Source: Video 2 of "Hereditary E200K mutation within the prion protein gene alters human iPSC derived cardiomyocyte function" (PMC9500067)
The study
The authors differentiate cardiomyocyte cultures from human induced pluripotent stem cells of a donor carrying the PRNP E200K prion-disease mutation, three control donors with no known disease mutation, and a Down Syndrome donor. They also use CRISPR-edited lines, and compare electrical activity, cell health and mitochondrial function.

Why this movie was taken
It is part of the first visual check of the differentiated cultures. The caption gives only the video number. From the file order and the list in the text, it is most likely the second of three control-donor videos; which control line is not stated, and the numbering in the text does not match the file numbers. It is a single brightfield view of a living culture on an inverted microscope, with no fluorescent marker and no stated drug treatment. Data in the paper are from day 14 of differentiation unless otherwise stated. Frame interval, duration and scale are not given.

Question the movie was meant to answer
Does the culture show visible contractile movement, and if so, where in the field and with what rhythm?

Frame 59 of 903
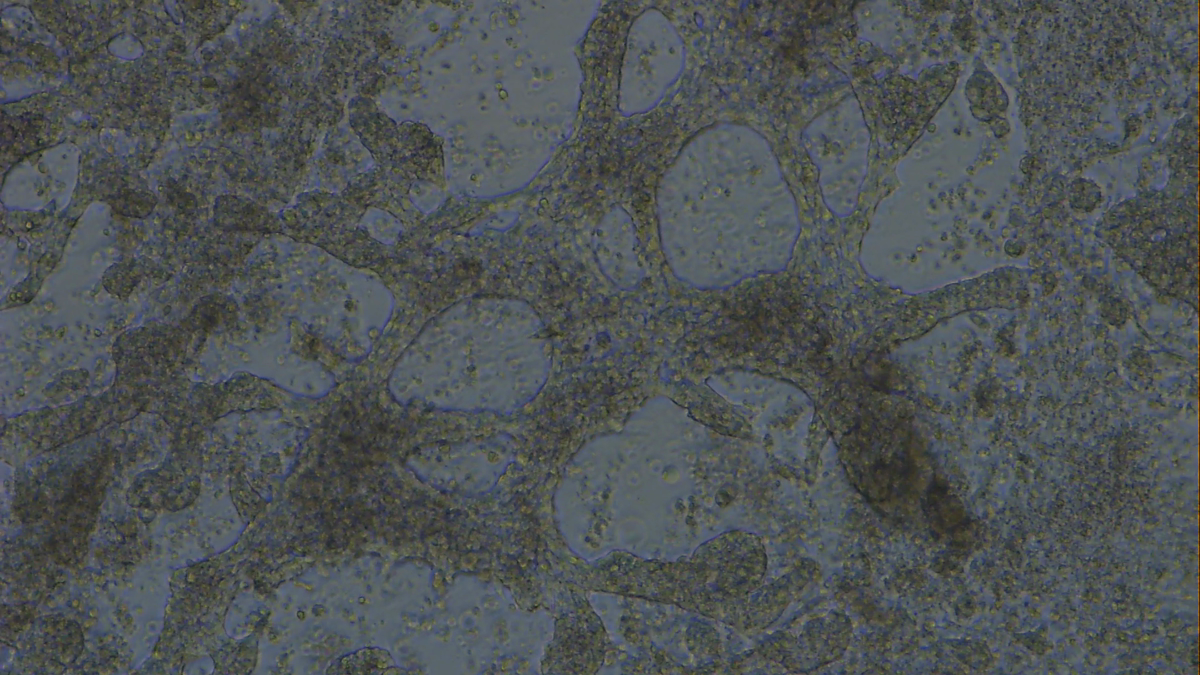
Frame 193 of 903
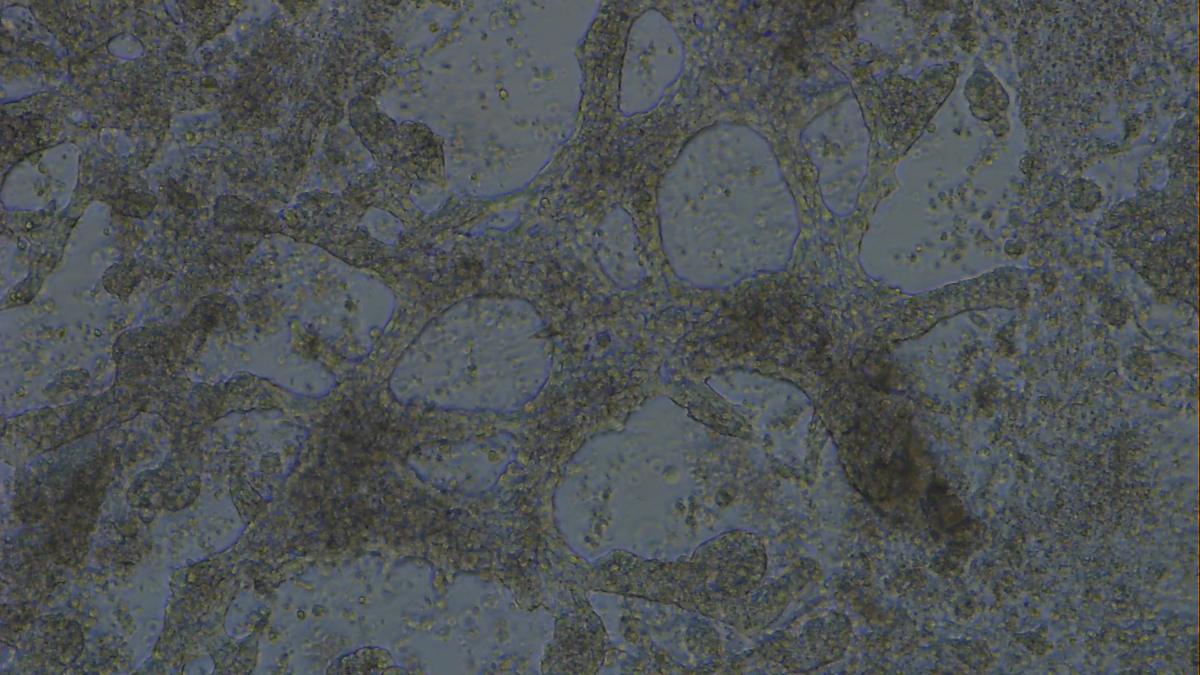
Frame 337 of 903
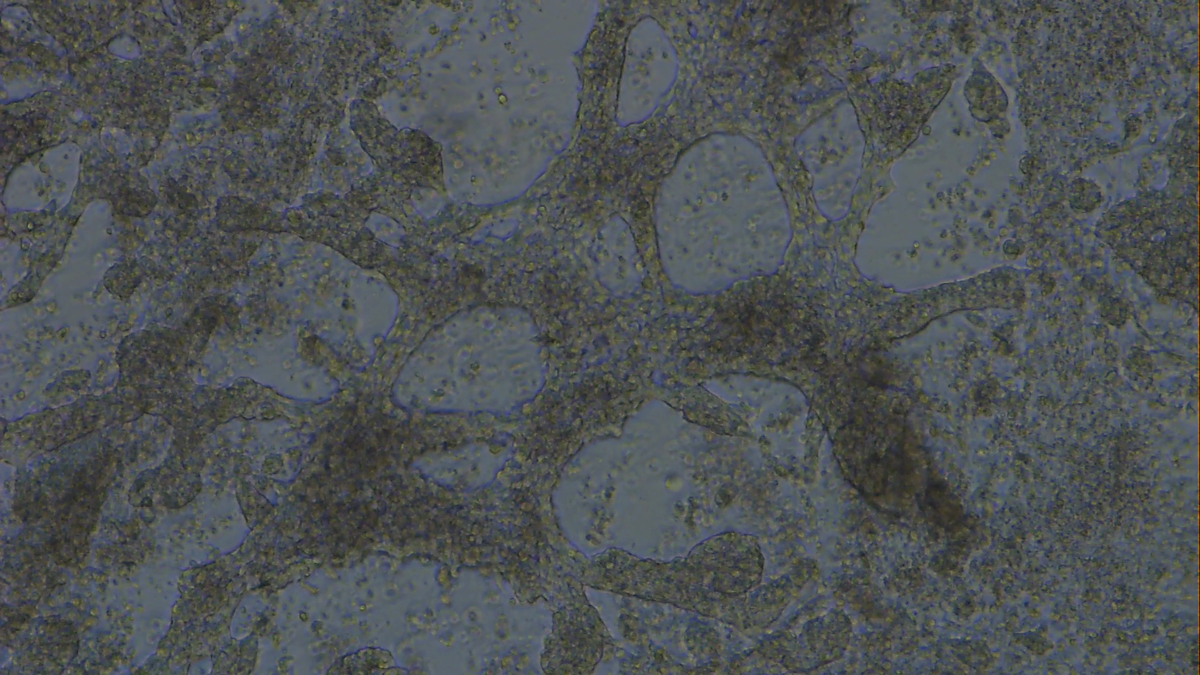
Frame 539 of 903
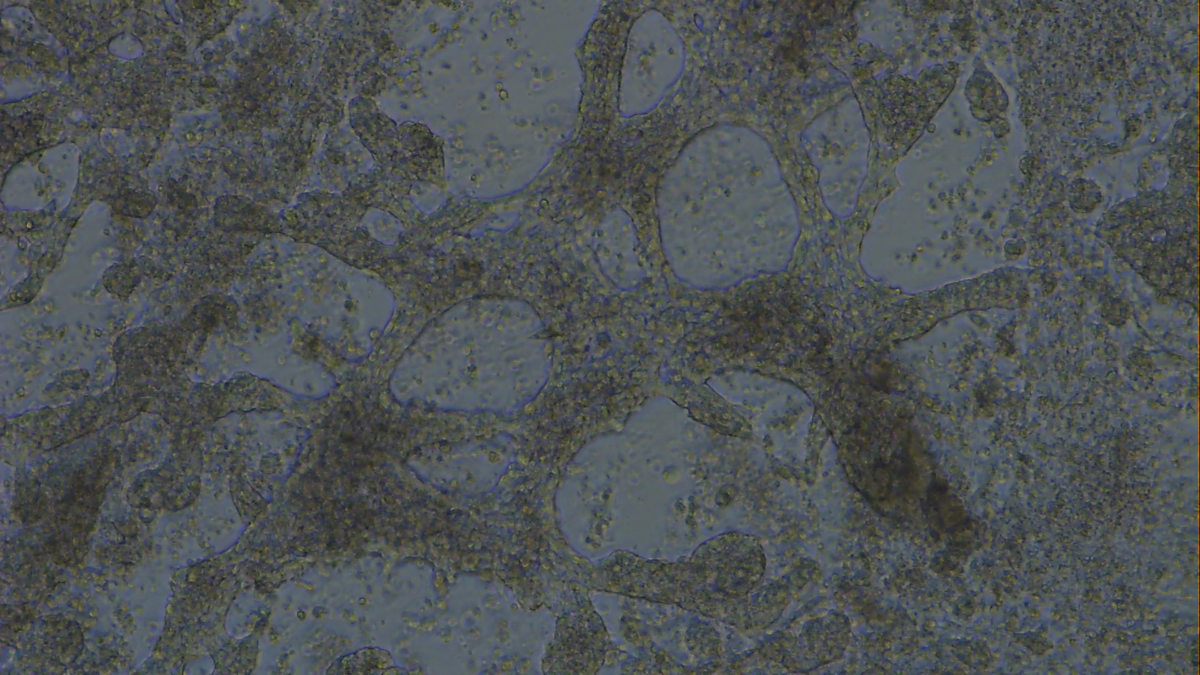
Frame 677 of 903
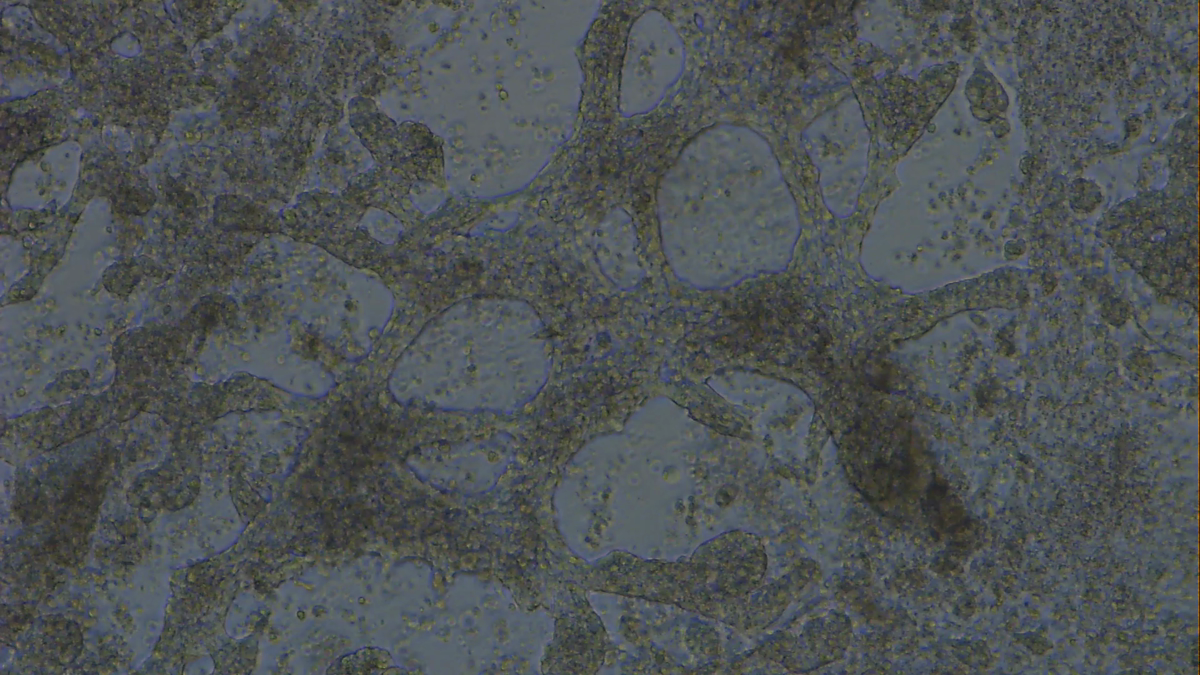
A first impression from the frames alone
The pile-led source comes on as a run and then stops; a steady faster pacemaker does not fit. By the notes' timings, eight beats in a row (213 to 541) start at the pile's base, 46-64 frames apart. If a steady pacemaker of that period sat there, it should also fire in the gaps of 80-86 frames at 7-89, 541-627 and 685-765, and before 903 after the beat at 827. In the kymograph the tissue near the pile is flat in the rests before 89 and 627 and at the end. The site is therefore switched on for a bout and then off, or its output is blocked outside the bout. Inference: triggered activity, a circulating wave around one of the tissue-free openings, or intermittent exit block fits better than the notes' 'faster site captures the network'. The openings are obvious candidate obstacles, but no circuit is seen.

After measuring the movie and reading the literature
Heart-cell sheet's beat source switches place, then back
In one dish of human stem-cell-derived heart cells, the starting side of the beat jumps from the upper-left corner to the bottom edge for seven beats in a row and then jumps back, and the bottom source gives no visible beat in four pauses long enough for it to have fired.

In a culture like this any patch may start the beat, and whichever fires first drives the rest. The question is whether one patch switches on for a run and then off. Mechanism cannot be tested here: movement is not voltage, and there is one bout in one field.

The run is real. Of 14 beats, seven in a row (not eight) come from the bottom side and the seven others from the upper-left corner: the corner leads the bottom edge by about 10-12 frames in the latter (4.4 in the truncated first) and trails by 10-20 in the run. A rightward kick of the bottom edge marks 7 of 7 run beats and 0 of 7 others. Seven together by chance has p=0.002.

The place was wrong, and mine is only approximate. In two beats from near rest a band at the bottom edge moves alone first, not the pile's base. Yet the lead over the pile is below the 2-frame sampling and appears in four corner-first beats too. The source may be off field.

The argument against a steady, always coupled pacemaker holds. The bottom fires within 50-63 frames seven times, but in 4 of 4 other long waits (77-89 frames) it does not. Relaxation leaves residual motion there (up to 0.31 px/frame), but the kick is at most 0.025 against 0.58-0.72 in the run. A tiny or off-field source with exit block stays possible.

The step to a special switch is weaker. The corner is irregular too, and the long gap after the run is largely travel plus a normal corner cycle: 19+59+11=89. On the other side, the bottom fired after 6 of 7 of its own beats but only 1 of 7 corner-driven ones, three of them cut short. Re-entry has weak hints (r 0.68, n=6), but onsets cover only 10-34 frames of the cycle and no circuit is seen. Simplest inference: competing foci of variable cycle that reset each other.

No other movie repeats it: 0 of 3 analysable of 5 opened. One control beats every 34-36 frames with a constant pattern; the E200K donor movie bursts but its patterns alternate.

The file list names this movie 200K/K(D), not a control. Raised interval variability in that genotype is reported (Fig 5g), but this movie's CV, 0.20, is within the control range, so no genotype link follows. I found nothing on beat origin in the passages and figures viewed. Moving pacemakers are established: 21 of 30 recordings, with a corner-to-corner exchange and return (PMC8920264). This is a clear example of a known behaviour.

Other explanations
Intermittent exit block of a steady bottom source: 15%. For: the top-bridge twitch at 891 does not spread, so local failure to spread may exist here. Against: no bottom kick in 4 of 4 windows; a tiny or off-field source would be invisible.
Triggered (afterdepolarisation-like) run: 13%. For: it follows a 58-frame short beat, stops abruptly, and firing persists after its own beats. Against: short couplings at 685 and 827 started no run. Not separable from automaticity by movement.
Re-entry round an opening: 8%. For: lag to the corner correlates with the next bottom cycle (r 0.68, n=6), and corner-to-bottom spread (SD 3.5) is slightly tighter than bottom-to-bottom (4.8); both weak. Against: onsets spread over 10-34 frames of about 55, no circuit is seen, and beat 209 starts from rest. Micro-re-entry or an off-field circuit is not excluded.
Steady, always coupled faster pacemaker: about 2%; 4 of 4 long windows are silent.
Artefact (drift, dropped frames, camera): about 1%; regions reverse order within the same frames and the far-right sheet stays nearly still.

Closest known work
PMC8920264 (opened), nearest: stem-cell-derived cardiomyocyte cultures on electrode arrays; the pacemaker region moved at least twice in 21 of 30 recordings, with an example going from top-left to bottom-right and later back. Same: two distant sites exchange leadership, with stable spells. Differs: electrical recording, longer runs, not this mutation. Left as new here: only the check that the losing side stays still in four windows longer than its own cycle, and the setting (by the file list, a PRNP 200K/K culture).
PMC4452796 (opened): rat monolayers with up to 3 activation sites in 30 s and 'occasional pauses between bursts of faster beats'. Differs in species and optical mapping.
PMC9135279 (opened): software to detect translocations and stable periods.
PMC9541716 (abstract only): beating variability in mouse cultures and contraction force.
PMC21500 (bursting calcium rotors, cited in PMC4452796): could not be opened.

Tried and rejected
Single-step optical flow against a rest frame saturated on motions of about 10 px; replaced by patch correlation. The pile onset at beat 379 (11.8 frames early) is a tracking error and was left out. My earlier statement that the bottom leads the pile by 1-3 frames is withdrawn as a discriminator (same lead in four corner-first beats). The low-threshold first-motion test failed to localise corner-first beats because the top twitch drags the whole field. A fixed 140-frame rhythm for the top-bridge twitch fits 611, 751, 891 but not the earlier gaps (134, 112); a delay of about 56-68 frames after the last network peak fits better, but beat 831, 62 frames after the last peak, shows no twitch. Reciprocating re-entry test inconclusive. The first other-movie scan failed and was rerun. No frame rate is given, so no seconds are quoted.

